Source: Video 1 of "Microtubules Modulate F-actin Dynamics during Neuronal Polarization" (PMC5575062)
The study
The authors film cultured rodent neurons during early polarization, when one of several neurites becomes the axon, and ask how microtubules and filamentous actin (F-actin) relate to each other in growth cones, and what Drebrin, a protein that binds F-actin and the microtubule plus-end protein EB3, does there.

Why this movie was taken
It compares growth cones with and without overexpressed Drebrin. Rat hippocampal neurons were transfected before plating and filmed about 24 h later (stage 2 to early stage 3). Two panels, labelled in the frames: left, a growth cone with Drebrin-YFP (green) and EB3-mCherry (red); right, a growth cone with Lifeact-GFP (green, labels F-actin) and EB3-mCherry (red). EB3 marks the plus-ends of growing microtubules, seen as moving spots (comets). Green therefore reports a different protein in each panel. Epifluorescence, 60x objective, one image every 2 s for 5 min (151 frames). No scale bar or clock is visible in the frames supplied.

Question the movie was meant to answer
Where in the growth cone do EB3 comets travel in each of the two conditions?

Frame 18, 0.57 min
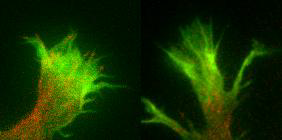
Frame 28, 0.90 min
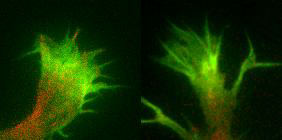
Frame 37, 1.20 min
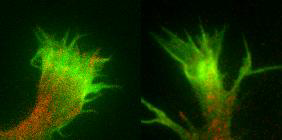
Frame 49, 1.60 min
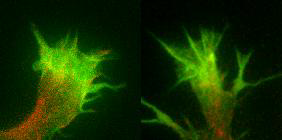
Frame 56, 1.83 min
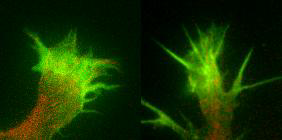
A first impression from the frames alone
EB3 stays near filopodial tips far longer than a simple run to the end would predict. Frames: EB3 stays in the outer part of the front filopodium at about 0.57-1.07 min, in the outer flank filopodium at about 1.53-2.27 min while that filopodium sweeps rearward, and near the front tip again at about 2.70-3.13 min. The filopodia do not lengthen to match. Established: EB3 marks growing ends and leaves them within seconds once growth stops. Inference: plus-ends may keep polymerising at the tip while the microtubule is drawn rearward with the actin it is coupled to, so growth and retrograde flow balance. Alternatives are relays of successive comets, or EB3 held by Drebrin without growth.

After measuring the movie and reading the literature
Growing microtubule ends linger near filopodium tips
In one growth cone with extra Drebrin, the marker of growing microtubule ends lingered in the outer part of filopodia in three episodes; only one stayed close to the tip for about a minute, and the two long episodes appear to contain several ends arriving one after another.

First, the limits. The decisive tests (tubulin speckles, myosin II inhibition, raw channels, a second Drebrin-YFP/EB3 cell) cannot be run on this material. Everything below is 3 episodes in 2 filopodia of 1 growth cone.

EB3 does linger in the outer part of these filopodia, but an unbroken stay beyond 30 s close to the tip occurs in 1 of 3 episodes, and several comets are visible in 2 of 3. Because green bleeds into red, I subtracted it and used an EB3-poor filopodium as control. The first front episode is mainly one comet that is within 8 px of the tip for 12 s and then drifts rearward; it weakens under stricter correction. The flank signal lasts 72 s in the outer 14 px, but is not near the tip at frames 57-67, reduces to 14 s at best under the harshest correction, and shows a first comet fading while a second climbs. The second front episode is robust: signal within 8 px of the tip for 62 s, and 56 s in the outer zone under the harshest correction. Its brightest point, however, is near the tip mainly at frames 86-99, and joining strands and re-brightening at frames 100 and 104 indicate later arrivals. The longest stretch without a visible arrival is 16-18 s.

Drebrin texture moves rearward 0.5-1 px per frame in the episodes, against comet advance of 1.1-1.6. This permits the reader's balance between growth and flow. Against it, one comet drifts back, and EB3 gathers again at frames 140-151 when Drebrin flow is near zero. EB3 passively held by Drebrin is unlikely, since a Drebrin-positive filopodium lacks EB3. The best reading is successive ends, each staying 10-20 s; that they are separate, still-growing microtubules is inferred, and the arrivals were judged by eye.

Whether Drebrin matters is untested. Rim occupancy was higher in the Drebrin cone (5.0% vs 2.5%), but counts of long-lived components and low-level filopodial signal did not consistently favour it.

The source paper reports EB3 entry and prints a kymograph through this very front filopodium, without measuring duration in the passages read. The nearest opened paper already describes EB3 comets slowing near the growth cone edge and suggests retrograde flow as the cause. What remains is a small description from one cell.

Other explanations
(1) Reader's balance: one end polymerises against flow of the actin it is coupled to. About 20% as main cause. For: rearward Drebrin texture, same order of speed as comets; 1 of 3 episodes has a near-stationary spot (front 2, frames 86-94). Against: visible re-arrivals in 2 of 3; front 1 drifts rearward rather than holding; EB3 also accumulates at frames 140-151 when measured Drebrin flow is near zero at frames 128-151 (0 near the base, 0 to -0.5 further out), so flow is not required.
(2) EB3 held by Drebrin without growth. About 8%. For: EB3 binds Drebrin; front 1 drifts back at about the Drebrin rate. Against: the control Drebrin-positive filopodium carries almost no EB3; front 2 does not drift back at frames 86-94.
(3) Cortical capture with short growth and shrinkage phases, as in myoblasts. About 9%; hardly separable from the best explanation at 2 s and this resolution.
(4) Bleed-through or compression. About 8% overall: negligible for front 2 (survives alpha 0.57), substantial for front 1 and for the weak parts of the flank.

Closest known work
Nearest opened: PMC6056669. Same: EB3 comets in growth cones slow within 1-2 um of the leading edge while polymerisation lasts as long there as elsewhere, and retrograde actin flow is offered as the reason. Differs: adult DRG neurons, no Drebrin overexpression, no single-filopodium dwell. What is left as new: a description of dwell and re-arrival in 2 filopodia of 1 Drebrin-overexpressing cone.
PMC5575062 (source, opened): same cell, entry and kymograph shown; dwell not measured in passages read.
PMC4485311 (review, opened): microtubule coupling to retrograde flow; Drebrin-EB3 needed for extension into filopodia (citing Geraldo 2008, not opened).
PMC1971230 (opened): microtubule ends stay at the myoblast cortex by alternating growth and shrinkage; EB3 depletion cuts dwell 3-fold.
PMC6225807 (opened): model with flow-coupled, bounded microtubule growth.
PMC5537610 (opened): Drebrin and dynamic microtubules in filopodia of prostate cancer cells.
PMC9917429 (opened): growth cone actin flow unaffected by acute EB1 loss.
PMC2173029 (Schaefer 2002, likely the closest on filopodial microtubules and flow): not available, so novelty against it is unchecked.

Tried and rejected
Single-spot tracking of front 2: jumped to a joining strand after about frame 94. Filopodium mask percentiles across movies: confounded by bleed-through and mask differences; did not favour Drebrin consistently. Space-time components: merge with the cone body, near noise in Video 5; mixed result reported above. Raw red display: Drebrin bleed-through makes EB3-poor filopodia look red. Drebrin flow as proof of balance: rejected, since EB3 also gathers at frames 140-151 with little flow.

